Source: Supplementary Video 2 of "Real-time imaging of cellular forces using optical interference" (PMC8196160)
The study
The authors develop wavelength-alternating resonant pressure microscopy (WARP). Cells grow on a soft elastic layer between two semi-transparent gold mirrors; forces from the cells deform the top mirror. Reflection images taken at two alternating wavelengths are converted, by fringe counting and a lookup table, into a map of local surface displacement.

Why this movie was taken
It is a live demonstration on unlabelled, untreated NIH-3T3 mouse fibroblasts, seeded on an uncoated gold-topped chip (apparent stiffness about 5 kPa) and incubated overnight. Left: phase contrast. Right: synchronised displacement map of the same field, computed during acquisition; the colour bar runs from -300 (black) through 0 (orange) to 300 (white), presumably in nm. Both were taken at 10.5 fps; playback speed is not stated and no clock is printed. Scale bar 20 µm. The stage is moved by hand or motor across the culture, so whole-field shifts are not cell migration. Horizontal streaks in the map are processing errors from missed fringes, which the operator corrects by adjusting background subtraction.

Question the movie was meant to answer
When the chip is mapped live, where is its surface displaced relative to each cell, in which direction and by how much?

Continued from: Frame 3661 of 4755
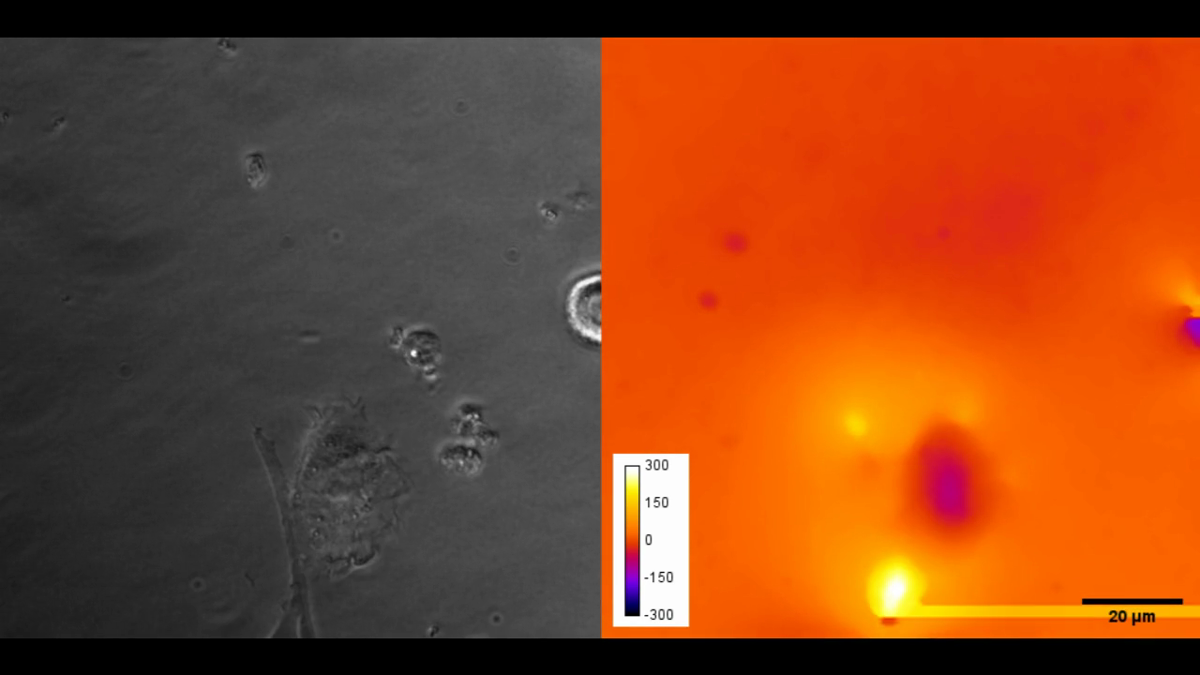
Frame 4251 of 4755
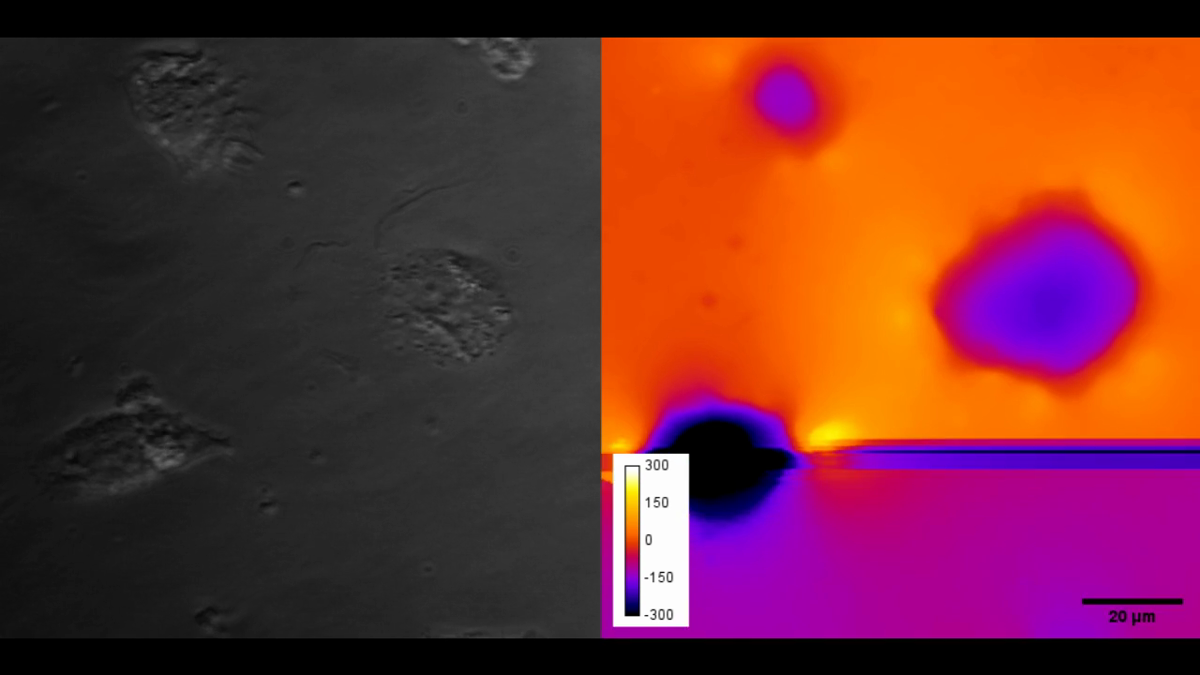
The stage has reached three fibroblasts that load the surface very differently side by side. The lemon-shaped one concentrates its pull: the surface rises at its tapered tip and just beyond its blunter end, about 42 µm apart, and sinks past -300 between them. The round, granular cell instead sinks a broad dent, about 40 µm across but only -190 deep, with faint lifts around it. The dent outreaches its 25 µm granular body. The stiff gold film spreads any load sideways, but the strongest of these lifts, near +100, lies by fine curved lines outside the body, so tension probably extends into a thin margin that the lines outline. Its many adhesions may share the pull, although elastic bulging could also give such a diffuse rise. The third cell makes a small dent near -130.

All three hold their patterns for about 19 s if every acquired frame is shown; the sharp-edged drop across half the map is a fringe error.

Two cells passed earlier also kept steady loads side by side. A compact one held a deep, nearly saturated dent with lifts of up to about 160 around its margin, supporting multipolar anchoring. A broad, thinly spread one sank the surface by about 190, with a faint lift at the tip of a thin process.

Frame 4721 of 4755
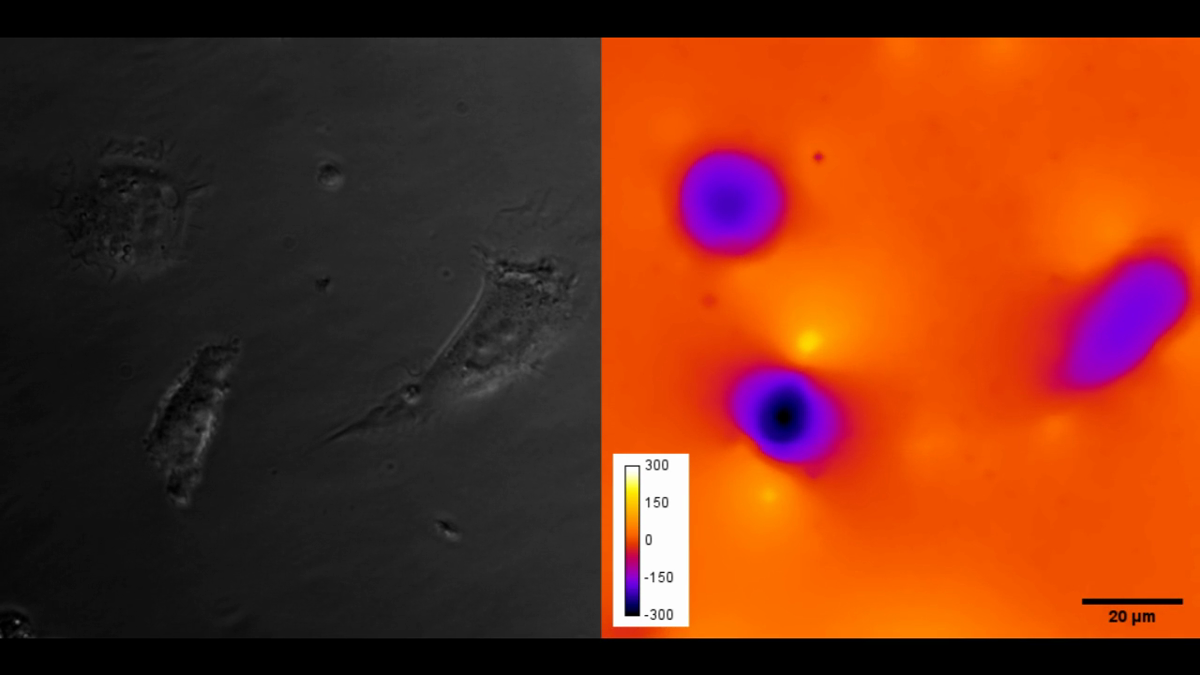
These three newly reached fibroblasts all press the surface down, but only the narrow one combines a deep dent with clear end lifts. It sinks the surface to about -300 beneath its body and raises it close to its two tips, by roughly 165 and 110, about 31 µm apart. The dent is no longer along the cell than across it, again suggesting that end anchors limit sinking along the pulling axis. The ragged, rounded cell makes a nearly circular dent near -200 with scarcely any lift; its many fine projections may spread the upward load thinly.

The wedge-shaped cell sinks the surface by only about 160 along its body, with faint lifts around it, including a barely detectable one at the tip of its long process. Its concave edge and pointed process therefore do not guarantee strong vertical pull, as with the weak spindle.

Once the fringe streaks cleared, the patterns were unchanged over about 7 s. On the way, a triangular cell with a round neighbour kept a dent flanked by lifts, while granular clumps left no clear dents of their own. There the whole map sloped by several hundred from side to side and its zero level jumped, so depths in that stretch cannot be trusted.

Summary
Anchored fibroblasts deform the soft chip in a repeated pattern: the surface rises near cell margins and sinks beneath cell bodies. From other work, this probably reflects myosin II tensing actin cables between focal adhesions. The inward pull twists the substrate at each adhesion (PMC10799850) and may bow the gold film downward under the body (PMC12643016), so a dent need not mean the nucleus pushes. Neither proteins nor forces are measured here.

The stage surveys many cells over about 450 s, if every acquired frame is shown. A compact cell makes a moderate dent at the start. From about 59 to 94 s, one strongly pulling fibroblast holds a saturated dent and two end lifts, which vary by only a few per cent whenever the map is clear. Well-spread cells follow (about 99-131 s), then nearly flat, cell-sparse ground (192-193 s). A triangular fibroblast lifts three corners (about 231-275 s), a long spindle pulls weakly (about 285-299 s), and a wedge-shaped pair pulls strongly (about 320-347 s). Neighbours later differ widely (360-453 s).

Each cell's pattern stayed steady for the seconds it was watched. Abrupt collapses, as at 328 s, were missed fringes, reversed without change in cell shape. No relaxation, migration or adhesion turnover was demonstrated.

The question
The movie answers this partly. Direction and location are clear for most spread cells: the surface sinks beneath the cell body, and usually rises at or just beyond tips, corners or processes. Frames 621-921 show two end lifts, 2621 three corner lifts, 3121 a spindle, and 4721 three contrasting cells. Dents range from about -80 to beyond -300, lifts from barely detectable to beyond +300, presumably nm. Largely flat ground in frames 2021-2031 serves as a natural control. One exception, a round mound of about +230 centred on a bright lens-shaped body (near 3241), lacks the contractile layout and may be a defect in the chip.

Magnitude is less certain, because the scale saturates under strong cells, zero level drifts (worst near 4401-4545) and fringe errors intrude (3441). Sideways displacement is not mapped, although sideways pull probably helps cause the vertical pattern, and displacement alone does not give force.

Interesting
1. Span and pointed shape predict pull poorly. The spindle, nearly 60 µm between lifts, raises the surface by less than 100, whereas a cell with anchors about 37 µm apart lifts it by 230-260. Myosin activity or adhesion strength may matter more. Moderately sure, from few cells; test by combining WARP with lateral traction mapping and phospho-myosin and paxillin staining, then a myosin inhibitor such as blebbistatin.

2. Some rounded or ragged cells make broad dents with scarcely any lift (4251, 4721). Many small adhesions may share the upward load, or elastic bulging and the spreading of load by the gold film may smooth it out. The pattern is clear, its cause uncertain; test with adhesion and actin imaging, plus mechanical modelling of the chip.

3. Similar-looking round cells differ: one sinks the surface by about 190, while another on a fibroblast's flank leaves no separate dent (921). They may differ in viability, attachment or mitotic state. Low confidence in any cause, since a strong dent could mask a small one; test with viability, DNA and integrin labels during longer imaging.

